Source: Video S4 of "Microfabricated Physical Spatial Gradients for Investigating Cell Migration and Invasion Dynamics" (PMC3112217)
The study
The authors make PDMS microchannels bonded to glass, in which a wide channel (15 µm wide, 10 µm high) joins a narrow one (4 µm wide, 10 µm high) through a tapered junction of 1 to 40 degrees. They film how single cells of three types (bovine aortic endothelial cells, MCF-10A and MDA-MB-231) behave in the tapered region.

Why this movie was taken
It is a sample recording of a bovine aortic endothelial cell (BAEC, primary culture) in one channel. No drug treatment is described. Unlabelled cells, transmitted light, 10× objective, 37°C, L-15 medium with 10% serum. Single panel showing a strip along the channel; the taper angle is not stated. Cells are loaded on the wide side, and those studied start out migrating towards the narrow channel. Methods give 2.88 min per frame (about 19 h for 398 frames if none were dropped); playback is 10000 times real time. No scale bar or clock; the stated channel widths give the scale.

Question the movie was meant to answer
How does a BAEC move, and does its direction or shape change, when it meets the tapered region?

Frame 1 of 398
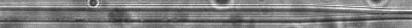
A bovine aortic endothelial cell in this channel must crawl as a single, neighbourless cell between walls that limit where it can spread. Endothelial cells normally move by Rac- and Arp2/3-driven actin assembly, which pushes a lamellipodium forward. Integrin adhesions grip the substrate while RhoA and myosin II contract the cell body and release the rear. In a 15 µm channel, only the two ends are free to protrude, so polarity reduces largely to a choice between forward and back. The taper tests that choice: as the width falls to 4 µm, the leading edge has less room to spread and the nucleus, typically the stiffest part of the cell, would have to deform to follow. The cell could elongate and enter, stall, or build a new front at its other end and reverse.

At the start, no cell is evident in the taper, where the close-up shows only the smooth, converging walls. A dark, granular patch in the wide channel, roughly 240 µm before the narrowing, is possibly a cell body, and fainter mottling ahead of it could be thin, spread cytoplasm. With weak unlabelled contrast, neither identity nor polarity can be settled from one frame; movement will have to show which material is alive.

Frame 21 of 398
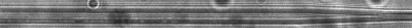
No cell makes net progress toward the taper in this first interval, about 58 min at the stated frame rate. Migrating endothelial cells commonly crawl some tens of micrometres per hour, so an actively advancing cell should have shifted visibly by now. Instead, the dark patch and the granular material ahead of it keep their places in the wide channel, with no advancing front or retracting rear. This weakens my suggestion that the patch is a cell body: it could be a fixed, out-of-focus feature of the device, although a spread, paused cell whose adhesions hold it in place would look similarly still.

The faint spots at the narrow end of the taper come and go without steady displacement, and the wall contrast changes along the channel, probably from a slight focus change, so neither shows a protrusion entering. The cell's response to confinement has not yet been tested here.

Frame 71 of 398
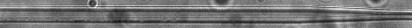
Still no endothelial cell can be seen migrating in this stretch of channel. Over about 2.4 h more (some 3.4 h since the start), the dark patch, a fainter one nearer the taper and the granules along the wall all hold their positions. The granules sharpen and fade only as the focus drifts back and forth. Even a paused, spread endothelial cell usually ruffles its edges, shifts its organelles and changes its outline over hours, so this stillness argues further against my first suggestion: the patch is more likely a fixed feature of the device or optics than a cell body, and the mottling is probably not cytoplasm.

A small irregularity at the wall where the taper ends is brief and does not advance, so it is not evidence of a protrusion. The BAEC has probably not yet crawled in from the wide side, though a very thin, flat cell could escape detection at this contrast. Its response to the taper remains untested.

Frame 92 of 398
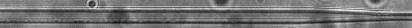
No endothelial cell enters or crosses the visible channel in this further hour (about 4.4 h since the start). The dark patches and wall granules again hold their places, with no travelling front, changing cell outline or retracting rear. This adds to the case that they belong to the device or optics rather than to a paused cell.

The fringe beside the narrow-channel wall doubles, brightens and then fades, but it had a similar single form at the start of the interval and no boundary advances along the channel. Focus drift explains this better than a cell squeezing through.

The BAEC is probably still outside this stretch, on the wide side. Arrival depends on a cell finding the channel and keeping its polarity along it, so a wait of hours need not mean that the taper repels cells. Confinement has not yet visibly acted on any cell here.

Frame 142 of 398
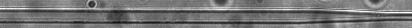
No endothelial cell can be seen entering the taper over this further 2.4 h (about 6.8 h since the start), so there is still no evidence of how confinement affects its direction or shape. The patches in the wide channel keep their positions and outlines, with no front extending and no rear retracting, which again fits fixed features better than living cytoplasm.

Small granules appear faintly in the channel before the taper and fade again. They could be vesicles in a very thin lamella, but no continuous cell edge joins them and they make no sustained advance, so drifting particles or focus changes are at least as likely. The brightening and splitting of the wall fringe at the taper entrance follows the wall itself, so it probably reflects slow focus or stage drift, not a cell pressing against it.

The BAEC probably remains outside this stretch, and the wait says nothing yet about its persistence or its ability to squeeze.

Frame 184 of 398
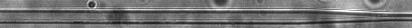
No endothelial cell visibly enters the channel or the taper in these two further hours (about 8.8 h since the start), so confinement still has no visible cell to act on. The old patches stay put, and no leading edge, moving nucleus-bearing bulge or trailing tail crosses the wide channel. A crawling BAEC would be expected to show at least one of these over this time.

The one change that builds up is outside the lumen: the area beside the taper brightens slowly and the wall fringe there splits. Both walls keep converging smoothly, and no cell boundary appears between them. Focus or illumination drift probably explains this. Scattered light from a cell just outside this channel is possible, but nothing here identifies one.

The cell is probably still on its way from the wide side. Its delay cannot be read as hesitation at the narrowing, because no cell has been seen to reach it.

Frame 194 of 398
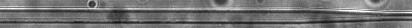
No endothelial cell comes into view during this half hour (about 9.3 h since the start), so neither its direction nor its shape has yet been tested by the taper. At typical crawling speeds a BAEC might cover only 10 to 20 µm in this time, so the short interval adds little by itself. It does continue the long stillness: the patches in the wide channel stay in place, and no cell edge forms between the converging walls.

The slow brightening beside the taper that I noted earlier does not build further, and the split wall fringe shifts back and forth along the wall. A cell pushing forward should instead carry a boundary steadily in one direction, so optical drift remains the better explanation. A few specks near the wall of the wide channel appear briefly and fade without advancing, which gives no sign of a lamellipodium.

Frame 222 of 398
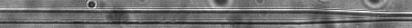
Still no endothelial cell can be seen crawling through the channel in this interval of about 1.3 h (some 10.6 h since the start), so the taper has not visibly acted on any cell's direction or shape. At a few tens of micrometres per hour, a BAEC that had entered would probably have carried its front or its thick nuclear region visibly along the channel. Instead, the patches between the walls stay in place and no cell edge crosses the lumen.

The wall fringe of the wide channel splits into two about midway through the interval and stays split. It does so along a long stretch of wall, with no boundary travelling along it and no matching change in the lumen, so a focus shift explains it better than a cell spreading against the wall. A very thin lamella could still be missed, but the cell is probably still outside this stretch.

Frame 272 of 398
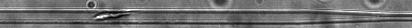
A cell, presumably the BAEC, has finally crawled in from the wide side and is heading for the taper. It appears after about half an hour of this 2.4 h interval. Its front then advances at roughly 80 to 90 µm/h, taking scale from the channel width, which is faster than I had assumed. The cell hugs one wall, its thin tip leading along it, so adhesion there probably helps guide and stabilise a single front.

Front and rear do not move evenly. The cell first trails a long, thin tail, which then shortens faster than the front advances, so the cell compacts from about 90 to 50 µm. Probably myosin II contraction pulled in the rear as its adhesions let go. Midway through this shortening the front briefly broadens across the channel, perhaps as a lamellipodium, then narrows again.

The cell's passage past the old dark patch confirms that the patch is not a cell. The taper remains about 200 µm ahead, so it has not yet been tested.

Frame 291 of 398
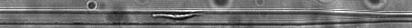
The endothelial cell keeps its polarity and crawls steadily toward the taper by cycles of stretching and recoil. Its front gains about 80 µm in some 55 min, close to 90 µm/h, with the tip still tapering along the same wall and no competing front at the rear.

Early on the front outruns the rear, which slows while the blunt back thins into a tail, so the cell lengthens from about 50 to 70 µm. The thicker region, probably holding the nucleus, then surges forward. A small knob at the tail's end, perhaps the last adhesive site, pulls in while the front briefly slows, shortening the cell to about 60 µm. Front and rear then advance together. Probably tension builds between front and rear adhesions until the rear ones yield to actomyosin contraction, though a pause in protrusion also contributes to the shortening.

These shape changes occur with roughly 125 µm of wide channel still ahead, so they are a baseline of normal crawling rather than a response to the narrowing.

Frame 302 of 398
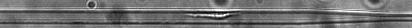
The endothelial cell completes another recoil-and-stretch cycle and keeps its polarity, gaining about 45 µm at the front in 32 min, again close to 90 µm/h. The rear moves first: over some 17 min it travels about 30 µm against 20 µm for the front, so the cell shortens from about 60 to 50 µm and the knob at its tail disappears. Probably the rear adhesions let go and myosin II contraction drew the body in.

The rear then slows by more than half while the front speeds up, drawing out a new thin tail and lengthening the cell to nearly 65 µm. The thick region, probably containing the nucleus, keeps moving forward. This order fits rear release freeing the front to protrude, though timing alone cannot prove the link.

The cell still hugs the same wall and leaves much of the channel width unused, so it is not yet squeezed. Roughly 80 µm remain before the walls converge, and neither shape nor direction can yet be attributed to the taper.

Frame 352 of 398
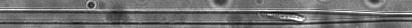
The endothelial cell enters the taper, then abruptly loses its front and reverses: its first clear change of direction. While still in the wide channel, its tail snaps forward by some 30 µm in one 3 min frame interval, leaving a cell about 35 to 40 µm long. Probably the last rear adhesions gave way under tension. The cell then stretches to about 80 µm as its front keeps advancing at 90 to 100 µm/h. The thicker region, probably holding the nucleus, reaches about mid-taper and spans toward the opposite wall. A thin process finally probes nearly three-quarters of the way in, where the gap is roughly 7 to 9 µm.

Within about 6 min the tip snaps back roughly 40 µm, while the old tail still draws forward. This leaves a compact, granular cell about 35 µm long that fills the gap. About 20 min after the collapse began, a thin process extends along the original wall toward the wide side. The body follows, trailing a faint strand toward the taper, probably a retraction fibre. So polarity collapses first and a new front becomes visible afterwards. In osteoblasts touching osteoclasts, protrusions likewise collapse within minutes and new ones form away from the contact (PMC5482063). Here the trigger and molecules are unknown.

The location suggests narrowing triggered the switch before full squeezing was needed, but a single spontaneous reversal cannot be excluded.

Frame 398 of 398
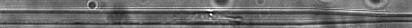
The endothelial cell sustains its reversal, crawling back into the wide channel for 2.2 h without re-entering the taper, so its polarity has truly switched. The new front first runs along the original wall at about 80 µm/h and stretches the cell from roughly 60 to 85 µm. The front then stalls while the former leading end, now the tail, pulls in by some 30 µm in 23 min: the same stretch-and-recoil cycle as on the approach, run backwards, probably again by actomyosin contraction as tail adhesions yield.

Movement then slows to well under half the earlier pace. The front broadens across the channel into a faint, granular fan, probably a lamellipodium, while a thin process reappears toward the taper and then draws forward. That could be a stretched tail or a brief competing protrusion.

The cell ends spread and motile, its tail roughly 80 µm from the taper. It has not regained the slender, wall-hugging form of its approach, so its new direction persists while its shape and pace stay altered. The narrowing may have redirected it, although one cell cannot prove the cause, nor show why it later slowed.

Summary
A single endothelial cell crawls by protruding at one end and drawing in the other. Rac- and Arp2/3-driven actin assembly probably extends the front, while integrin adhesions and myosin II pull the body forward. No molecule is labelled here, so the molecular roles come from other work.

For about 11 h no cell was visible, and the persistent dark patches proved to be fixed features. The cell, presumably the BAEC, then came in from the wide side. It advanced at roughly 90 µm/h along one wall, repeatedly stretching to 70 to 90 µm and recoiling, once to below 40 µm when its tail snapped forward. It entered the taper at about 15.3 h. At about 16.2 h its tip snapped back some 40 µm within 6 min and the cell compacted to about 35 µm. A new front was visible the other way by about 16.5 h. The cell kept this reversed polarity to the end (19.1 h), first at about 80 µm/h, then more slowly, broadening into a granular fan that was probably a lamellipodium.

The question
The movie answers partly. This BAEC approached persistently (frames 272 to 302), entered the taper and reversed without reaching the narrow channel (between frames 302 and 352). It was still in the wide channel, facing away, at frame 398. So its direction changed.

Its shape changed too, but stretching, recoil and compaction to under 40 µm all occurred before the taper as well. What was confined to the taper was the sudden retraction of the front, seen nowhere on the approach, and the body filling the gap between the walls. The slender approach form had not returned by the end. Another BAEC in the same study did cross a taper into the narrow channel, so narrowing need not force a reversal. One cell, with no straight-channel control and an unstated taper angle, cannot exclude a spontaneous one.

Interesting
First, the tip turned back where the gap was still roughly 7 to 9 µm, so the cell may sense narrowing through lost spreading room or wall contact rather than a blocked nucleus. Confidence is low to moderate, because the nucleus was not resolved. Label nuclei and actin, and compare reversal sites across taper angles and in straight channels.

Second, the old front collapsed within about 6 min while the old tail still drew forward, and a new front became visible only some 20 min after the collapse began. Collapse of polarity may therefore precede its rebuilding, perhaps through a burst of RhoA activity. In osteoblasts, local plexin activation at the front causes retraction there and new protrusions elsewhere, through RhoA/ROCK and Cdc42 (PMC5482063). The order here is fairly clear, the mechanism a guess. Image Rac, RhoA and Cdc42 biosensors at short intervals, and test partial myosin II or ROCK inhibition.

Third, the cell followed the same wall on approach and at the start of its retreat, leaving much of the channel unused. The BAEC that crossed in the other recording also kept to one wall for much of its approach. The wall or its corner with the floor may offer better adhesion and guide the front. Two cells do not establish generality. Score many cells, coat walls and floor differently, and label adhesions with paxillin-GFP.

